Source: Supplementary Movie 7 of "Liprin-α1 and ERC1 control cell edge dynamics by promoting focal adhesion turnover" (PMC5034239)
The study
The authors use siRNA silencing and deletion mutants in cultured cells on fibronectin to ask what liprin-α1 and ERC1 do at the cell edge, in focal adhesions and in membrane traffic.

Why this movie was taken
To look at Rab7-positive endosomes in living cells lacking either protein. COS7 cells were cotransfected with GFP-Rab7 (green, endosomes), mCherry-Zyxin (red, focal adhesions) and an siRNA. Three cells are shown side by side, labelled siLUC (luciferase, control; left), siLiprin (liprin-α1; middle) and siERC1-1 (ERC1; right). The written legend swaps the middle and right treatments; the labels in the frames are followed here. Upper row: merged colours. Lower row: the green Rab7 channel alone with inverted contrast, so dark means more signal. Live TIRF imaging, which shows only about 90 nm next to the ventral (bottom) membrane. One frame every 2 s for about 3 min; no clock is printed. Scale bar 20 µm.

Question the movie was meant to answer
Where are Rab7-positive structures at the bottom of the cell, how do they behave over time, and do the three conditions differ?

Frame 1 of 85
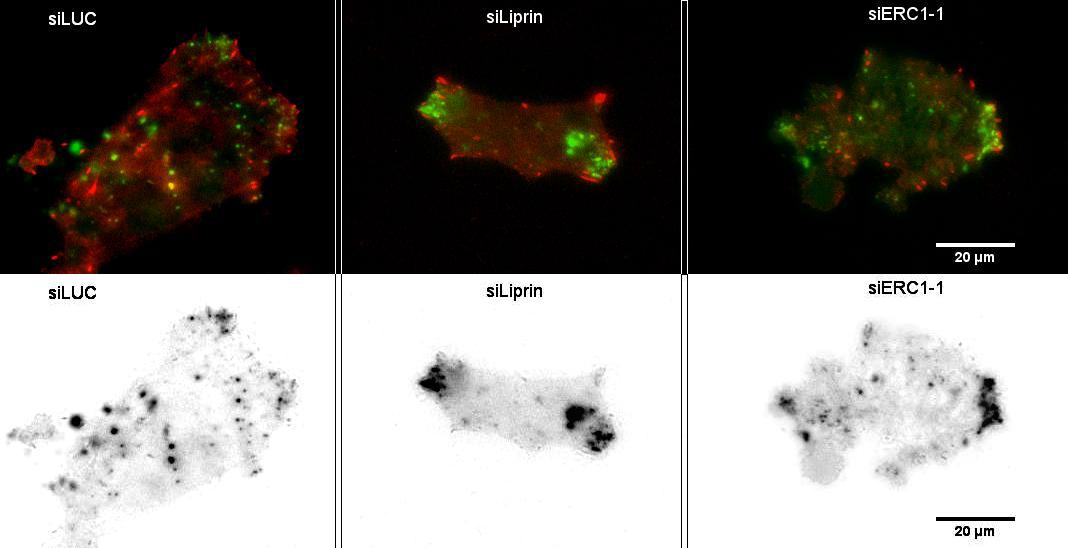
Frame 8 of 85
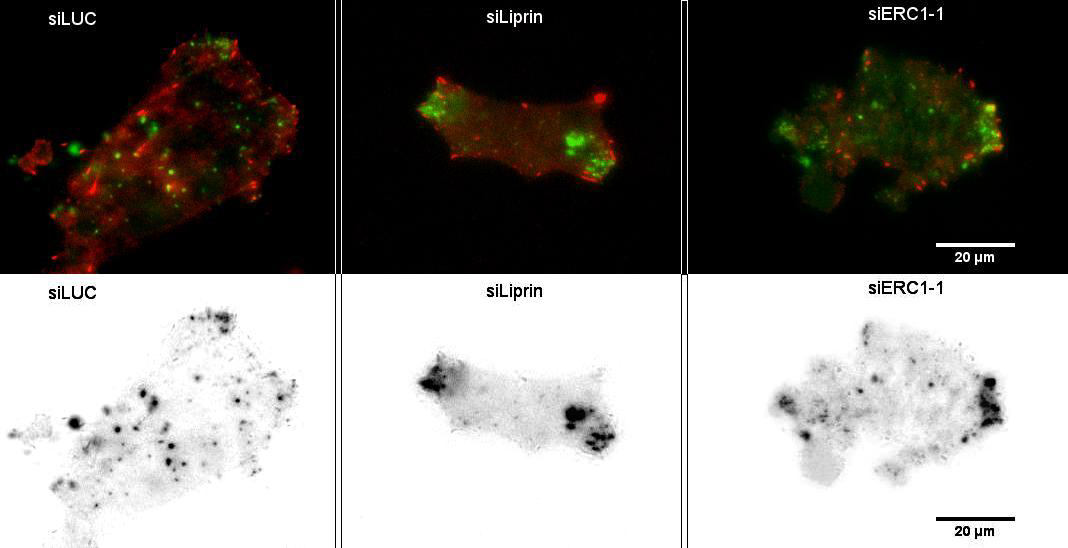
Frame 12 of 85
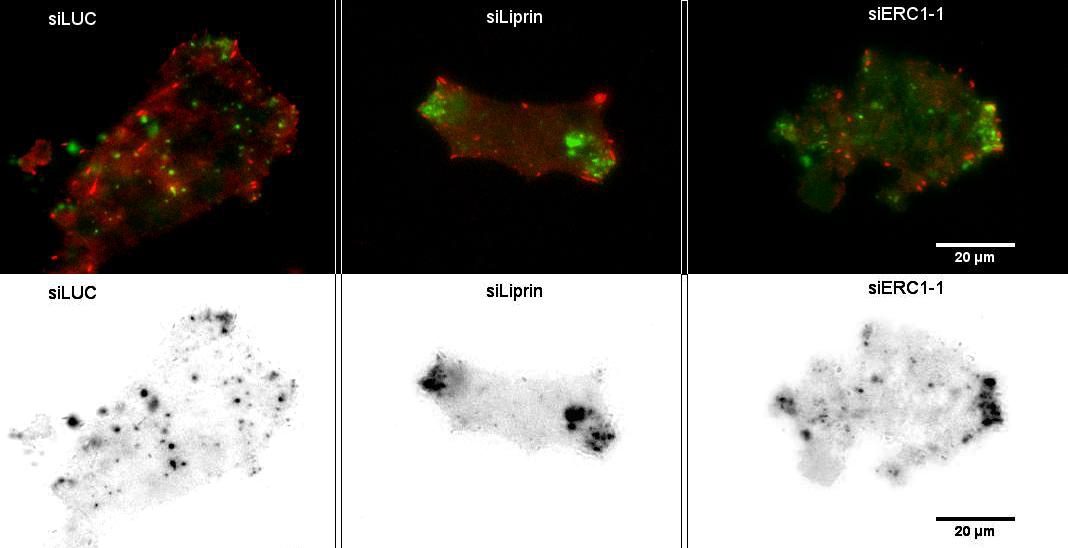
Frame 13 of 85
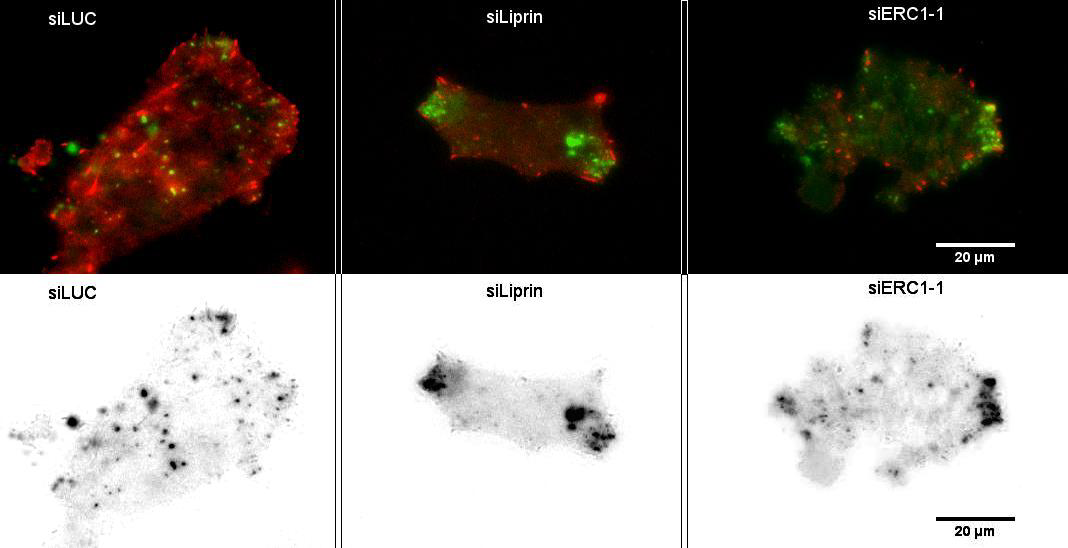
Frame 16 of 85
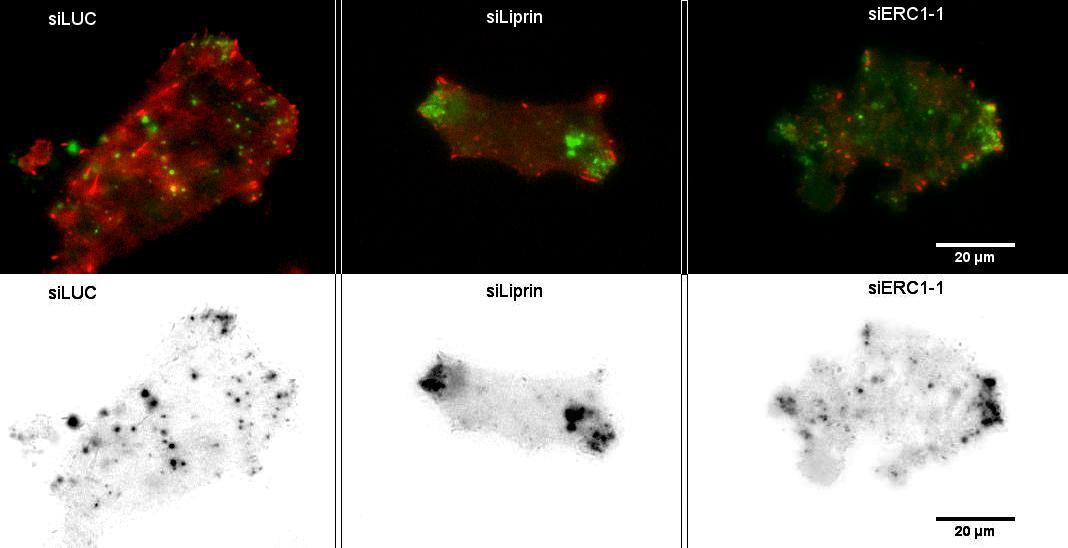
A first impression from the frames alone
Rab7 endosomes held in dense clusters near persistent adhesions after either depletion, but with different geometry. Seen: from the first frame the siLiprin cell holds bright Rab7 at two opposite ends, and the siERC1-1 cell holds it mainly along one edge with a smaller group opposite. Control endosomes are mostly separate. The clusters stay beside zyxin adhesions that persist to the end, and no inward stream is seen. Established: Rab7 endosomes normally shuttle along microtubules. Inference: losing either scaffold may shift the balance toward outward transport, or reduce release or fusion at the edge. The two-pole against one-edge pattern may simply follow cell shape. One cell is shown per condition.

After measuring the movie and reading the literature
Endosomes cluster at edges of scaffold-depleted cells
In two of two cells treated to remove liprin-α1 or ERC1, late endosomes sit in a few dense patches near the cell ends for the whole 3 minutes; the paper already reports and plots this, and its untreated cells show similar patches too.

Late endosomes, marked by Rab7, normally shuttle between the cell centre and its edge. The reader proposed that losing liprin-α1 or ERC1 holds them in dense clusters beside adhesions, arranged differently for each protein.

What fails comes first. The difference in arrangement is not supported: the siERC1 cell has an opposite cluster too, and in the paper's Figure 7c it is the ERC1-silenced cell that has two poles while the liprin-silenced cell has a ring with patches. The movie's legend and labels also disagree. Nearness to adhesions is not peculiar to depletion: it beats random placement in the siERC1 cell and in the control, but not in the siLiprin cell, whose largest mass lies several µm inside the edge. Adhesions persist in all three cells. And dense Rab7 clusters at cell ends occur without silencing, in MDA-231 cells with endogenous Rab7 (Figure 6) and, as smaller patches, in the COS7 cell of Movie 5.

What holds is clustering in 2 of 2 treated cells compared with 1 control. Two 6-µm discs carry 74% and 47% of Rab7 signal, against 25%. The smaller size of the treated cells explains part; area-matched windows of the control reach at most 60% and 38%. Relative to disc area, enrichment is only 3.0, 3.4 and 2.5-fold. The brightest areas overlap more between first and last frame (0.52 and 0.55 against 0.30), and patches matched for contrast keep their pattern slightly longer. This is uneven: the siLiprin outer field remodels like control. Few tracked spots moved far, and no inward stream appeared although most bright test spots added to the movie were recovered. Movement inside dense masses remains hidden.

The cause is untested. The movie cannot tell more outward transport from less release or from shape. Rescue, cells of equal shape and photoactivation cannot be done here. The paper's evidence for a scaffold effect is more Rab7 per peripheral adhesion and no change in Rab6 (Figure 7). Against it, liprin-N, which displaces ERC1, leaves Rab7 unchanged (Supplementary Figure S5), and the 10-µm 'periphery' takes in the whole siLiprin cell.

The finding is the paper's own: its text cites this movie for more Rab7 clusters at the periphery and Figure 7e plots it. Related work links peripheral lysosomes to adhesions and weaker protrusion. What is left is a weak lead on cluster lifetime, from one cell per condition.

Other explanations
1. Cell size and shape. For: silenced cells have about 0.4-0.5 of control area (Fig 7d); siLiprin masses lie at the two ends of an elongated cell; unsilenced elongated MDA-231 cells do the same (Fig 6); lysosome position varies with fibroblast shape enough that others used micropatterns (PMC3240744). The paper's periphery is 10 µm wide and holds 100% of this siLiprin cell, 92% of siERC1 and 74% of siLUC. Against: area-matched windows and Fig 7h. Contributor about 60%, sole cause about 25%. For the geometry difference, shape or chance about 85%.
2. GFP-Rab7 expression or display scaling. Rank masks reduce display effects; expression is unmeasured. About 15%. Endogenous Rab7 clusters too (Fig 6).
3. TIRF depth favouring closely attached ends. Fig 7 is TIRF throughout for Rab7 counts; Fig 6 is confocal and still shows end clusters, but in unsilenced cells. About 15%.
4. Swapped labels: movie legend and frames disagree. Fig 7c has the ERC1 cell two-poled and the liprin cell ringed, which loosely fits the legend, but one cell cannot settle it.
5. Blocked fusion or reduced inward release: no readout; cannot tell.
Rivals can act together, so figures do not sum to 100.

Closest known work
NEAREST: PMC5034239 (source; opened): same movie, same clustering result, plotted for a population. Left as new: only a modest difference in pattern persistence in one cell per condition.
PMC13703789 (passages opened): peripheral LAMP1 lysosomes at paxillin adhesions; pushing lysosomes out lowers protrusion and raises adhesion number/area. Same association; no liprin/ERC1 depletion.
PMC3240744 (passages opened): Arl8/SKIP/kinesin-1 move lysosomes to the periphery, scored in corners of micropatterned cells. Same distribution; different cause.
PMC4995097 (passages opened): liprin/ELKS/LL5β/KANK patches around adhesions linked to microtubules. Possible route; no Rab7 result in the passages read.
PMC6706427 (passages opened): late-endosomal CLIC4/MMP14 at focal adhesions; no scaffold depletion.
PMC7326902 (abstract in search only): annexin A6 loss gives peripheral but more mobile late endosomes; here the pattern is less changeable.

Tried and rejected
Correction: the first S5 measurement (Jaccard 0.33, discs 13+9%) used a cell mask with holes and is withdrawn; a check with a filled hull gives 0.41 and 10+7%, and 0.29 against 0.13 for the outer 3 µm. Geometry by treatment: rejected by Fig 7c, and the siERC1 cell has an opposite cluster. Fixed thresholds and the a check siERC1 mask (may include the scale bar): replaced by rank masks and a check. Pixelwise proximity null: ignores clumping; replaced, which removed significance in siLiprin. Texture from the clipped inverted panel: repeated in the unsaturated merged panel. Optical explanation for slower pattern change: contrast matching did not remove the difference. Coalescence of the siLiprin mass: largest object at threshold 150 went 30 to 44 µm2 while siERC1's went 35 to 20; unsafe because of clipping and threshold merging. Label swap: unresolved.

